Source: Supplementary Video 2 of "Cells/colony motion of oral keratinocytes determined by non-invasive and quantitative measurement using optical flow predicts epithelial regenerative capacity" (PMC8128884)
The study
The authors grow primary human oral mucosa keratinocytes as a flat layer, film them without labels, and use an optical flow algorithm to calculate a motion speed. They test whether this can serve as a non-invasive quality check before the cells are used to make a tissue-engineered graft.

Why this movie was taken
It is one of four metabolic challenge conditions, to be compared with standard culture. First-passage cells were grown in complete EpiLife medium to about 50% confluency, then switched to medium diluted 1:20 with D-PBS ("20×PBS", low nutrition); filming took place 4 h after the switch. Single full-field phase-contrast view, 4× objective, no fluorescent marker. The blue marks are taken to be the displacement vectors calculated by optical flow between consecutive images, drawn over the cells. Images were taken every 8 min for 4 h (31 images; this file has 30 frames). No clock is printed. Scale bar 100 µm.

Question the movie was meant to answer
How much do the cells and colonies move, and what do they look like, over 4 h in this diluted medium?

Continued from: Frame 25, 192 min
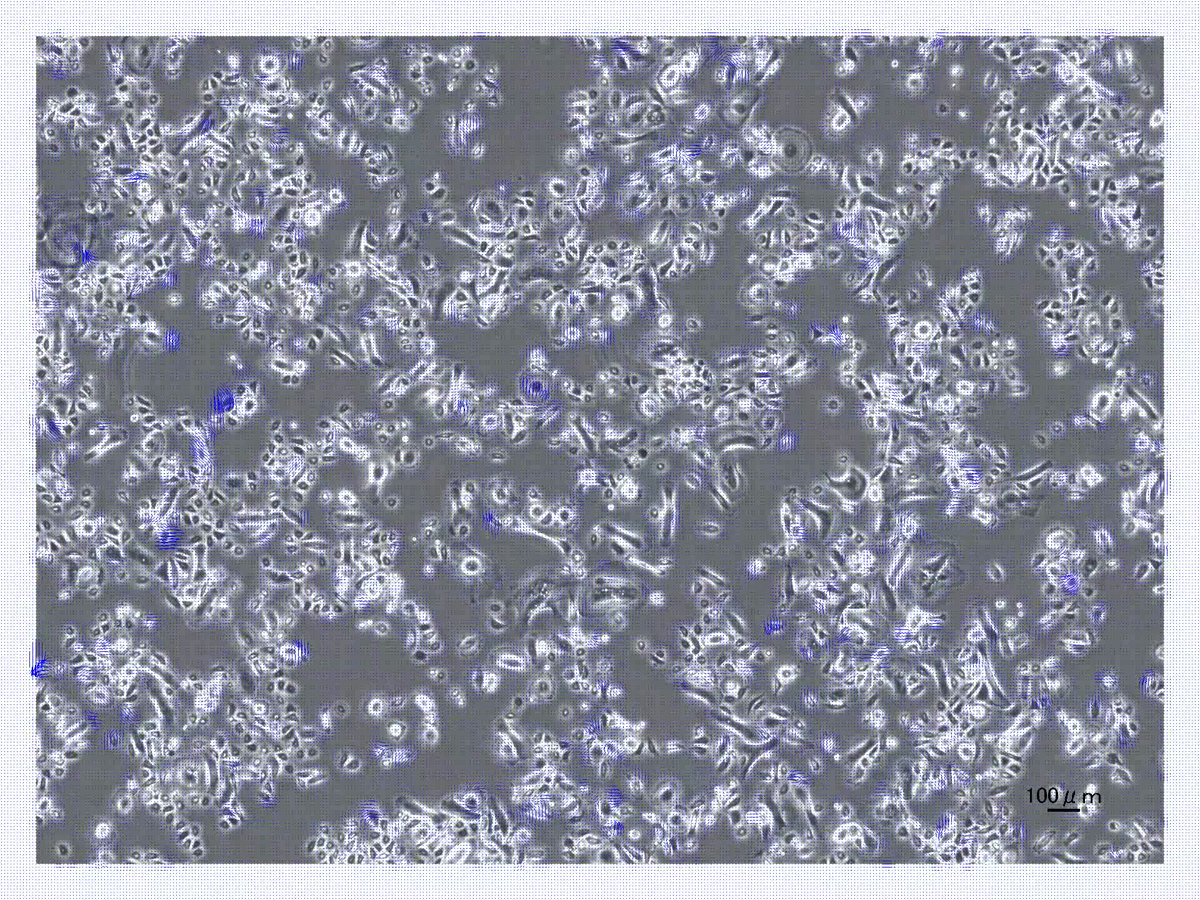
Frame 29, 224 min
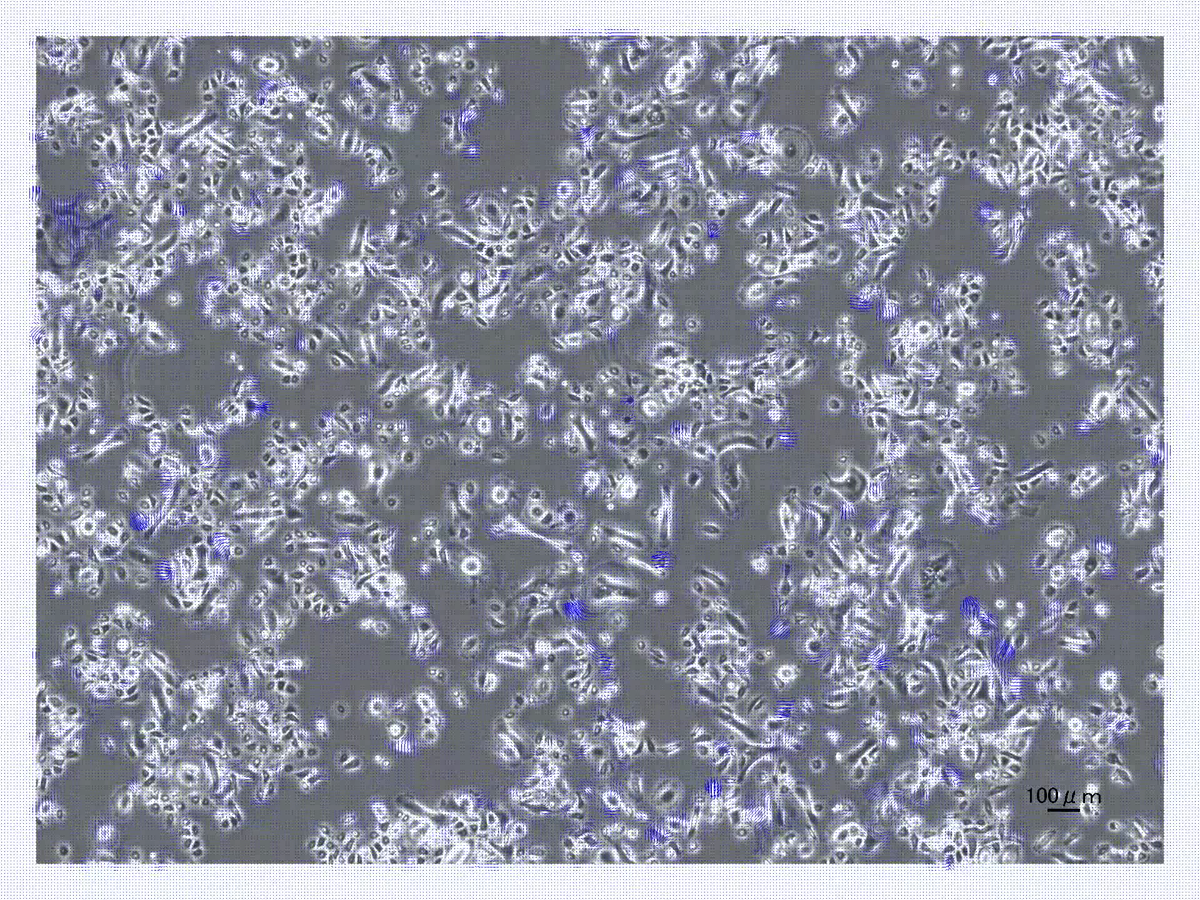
Nearly eight hours after the medium was diluted, most keratinocytes remain anchored, reshaping locally, and the paired round cells in the lower-left gap hold their places. Overall motion has edged up from its low near 90–120 min, which argues against steady exhaustion of fuel. The cell that had lengthened along the left-hand colony margin loses most of its vectors by 208 min and is shorter and more compact by 224 min, so its directed movement was an episode.

The crawler in the lower-left gap has lasted much longer. Its small companion lobe flares at 208 min and is left behind as a bright dot by 216 min, while the elongated cell presses on and touches the lower of the paired cells by 224 min, having covered about 145 µm since 64 min. A rounded bright cell at the colony margin facing this gap stays active until 216 min, then is drawn out into the open space at 224 min, which looks like protrusion rather than division.

Near the right edge, the small round body left at 192 min brightens and grows into a broad ring, so it is a rounded cell still in place. The large granular cell near the left edge becomes densely active at 216–224 min while spread, again suggesting ruffling or granule movement. New bursts beside the central granular cell and in the right-hand colony show no coordinated spread. Without an identified standard-medium control, low motility cannot be assigned to dilution alone.

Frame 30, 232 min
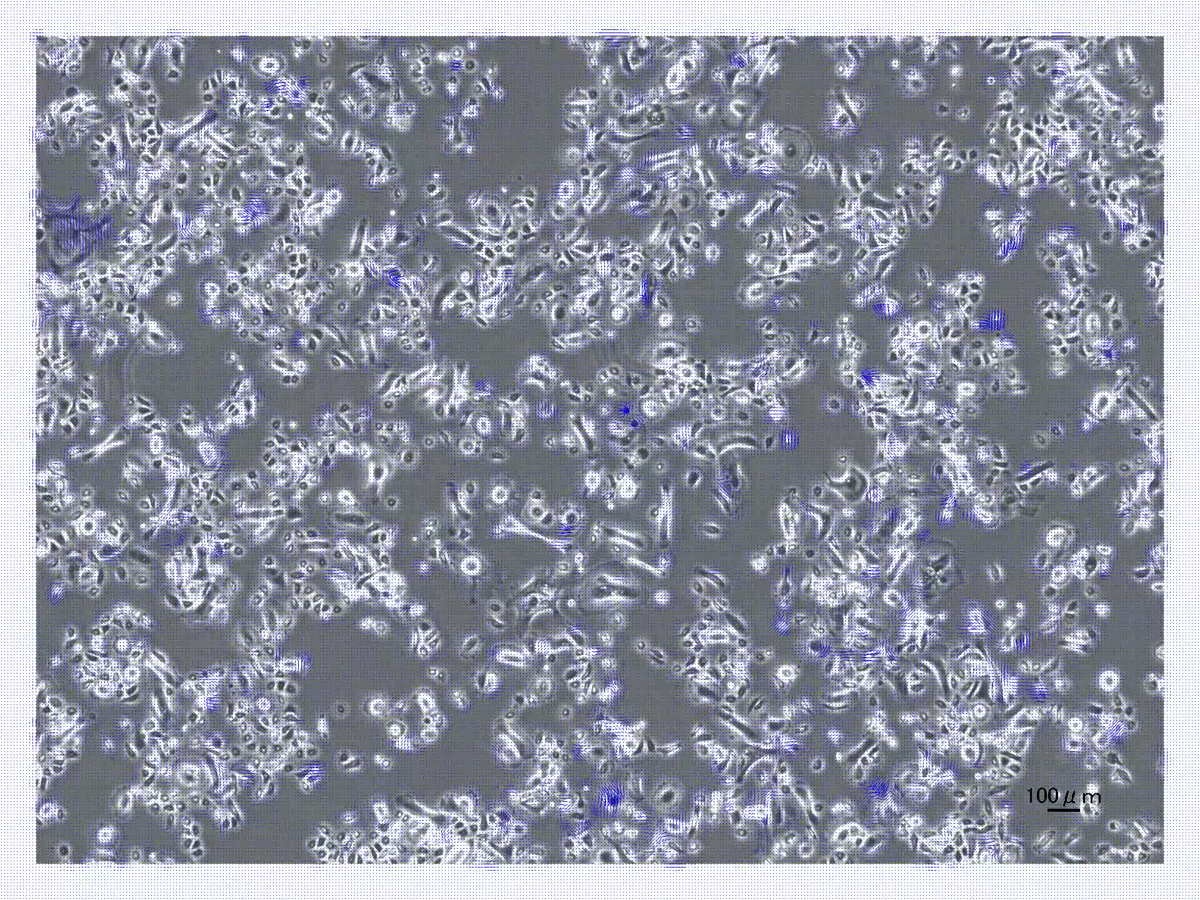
The keratinocytes end the film, about eight hours after dilution, still mostly attached and active mainly through local shape change. The main colonies and gaps are recognisable from the start, but the match is loose: the lower central colony, a compact cobblestone sheet at 0 min, is now thinner, with fewer flat cells and more bright, drawn-up or stretched ones. Contraction and some loss probably both contribute.

Which cells are active has turned over again within 8 min. The spindle-shaped cell beside the central granular cell, in a burst at 224 min, is now a small round bright body: the same collapse it showed earlier, before it re-spread. At the margin of the lower-left gap, the newly elongated cell reaches farther into the open space with vectors at its tip, and the crawler still lies against the paired round cells. Other cells flare near the lower edge and in the right-hand colonies. This fits asynchronous, cell-by-cell bouts of contraction and protrusion without a shared signal.

In the lower right-hand colony, one bright cell broadens as its densest vectors fade, possibly re-spreading, though rounding or division could look similar. Nearby, a thin, stretched body carries vectors along its length, perhaps an extending process. Two compact dark bodies near the centre shift some tens of micrometres, suggesting loose cells or debris rather than crawling.

The large granular cell near the left edge stays active while spread. No widespread detachment follows.

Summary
Keratinocytes crawl by coupling actin-driven protrusion to integrin adhesion and actomyosin contraction, paid for with ATP and promoted by growth factors; in other work EGF is a main driver of oral keratinocyte motion (PMC10392064). About four hours into dilution, the cells were attached in loose colonies with abundant motion vectors. Motion fell sharply over the first half hour, was lowest around 90–120 min, and rose modestly later. Most isolated landmark cells moved from zero to a few tens of micrometres in four hours. Bursts in single cells were often abrupt rounding, re-spreading or sliding of loose cells: a spindle cell beside the central granular cell collapsed at 80–88 min, re-spread from 144 min and collapsed again by 232 min, and a bright oval cell vanished after 104 min. Persistent crawling was rare but real. One elongated cell advanced about 155 µm into the lower-left gap between 64 and 232 min, and one left-hand cell shifted and lengthened by 192 min, then shortened. The lower central colony thinned, and its cells became brighter and more drawn up. No general detachment appeared.

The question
The movie answers partly. The main gaps and colonies are recognisable throughout, but their edges changed: roughly a third of the initially bare area no longer looked bare at the end. Estimated from the images, mean motion over cell areas was roughly 15–20 µm/h after the first half hour, an approximate value because the drawn vectors disturb it. A representative movie from the same study, its condition not stated, moved roughly three to four times faster, and the fivefold-dilution movie nearly twice as fast; neither showed this initial fall. These are different fields, so the comparison is suggestive, and an identified standard-medium control is still needed. Vector rescaling cannot explain the early drop, but settling or image processing may contribute. Cells ranged from small polygonal or spindle-shaped to large and flat, with scattered bright, round ones.

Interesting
First, one cell crawled steadily at about 55 µm/h while neighbours stayed fixed, leaving a small lobe behind at 216 min. Dilution therefore did not remove the machinery for polarity from every cell. I am confident of the movement, not of why this cell differs. Imaging actin and EGF-receptor or ERK activity, with fuel and EGF restored separately, would test it.

Second, the large granular cell near the left edge was flat and active at 0–32 min, ringed by a bright halo at 56–80 min, flat again by 96 min and active at 216–232 min. Reversible doming of a differentiating cell could explain this, as could a loose cell passing over it; my confidence is moderate. Focal stacks with actin and involucrin markers would separate them.

Third, a bright rounded cell left the left margin after 128 min, and activity ran inward to about 176 min, too fast for ordinary crawling; the bright body was gone by 184 min. A loosely attached cell is likelier than a relayed signal, with moderate confidence. One-minute imaging with a membrane label, before and after a gentle wash, would test it. Such cells also warn that a motion score mixes crawling with rolling and collapse.

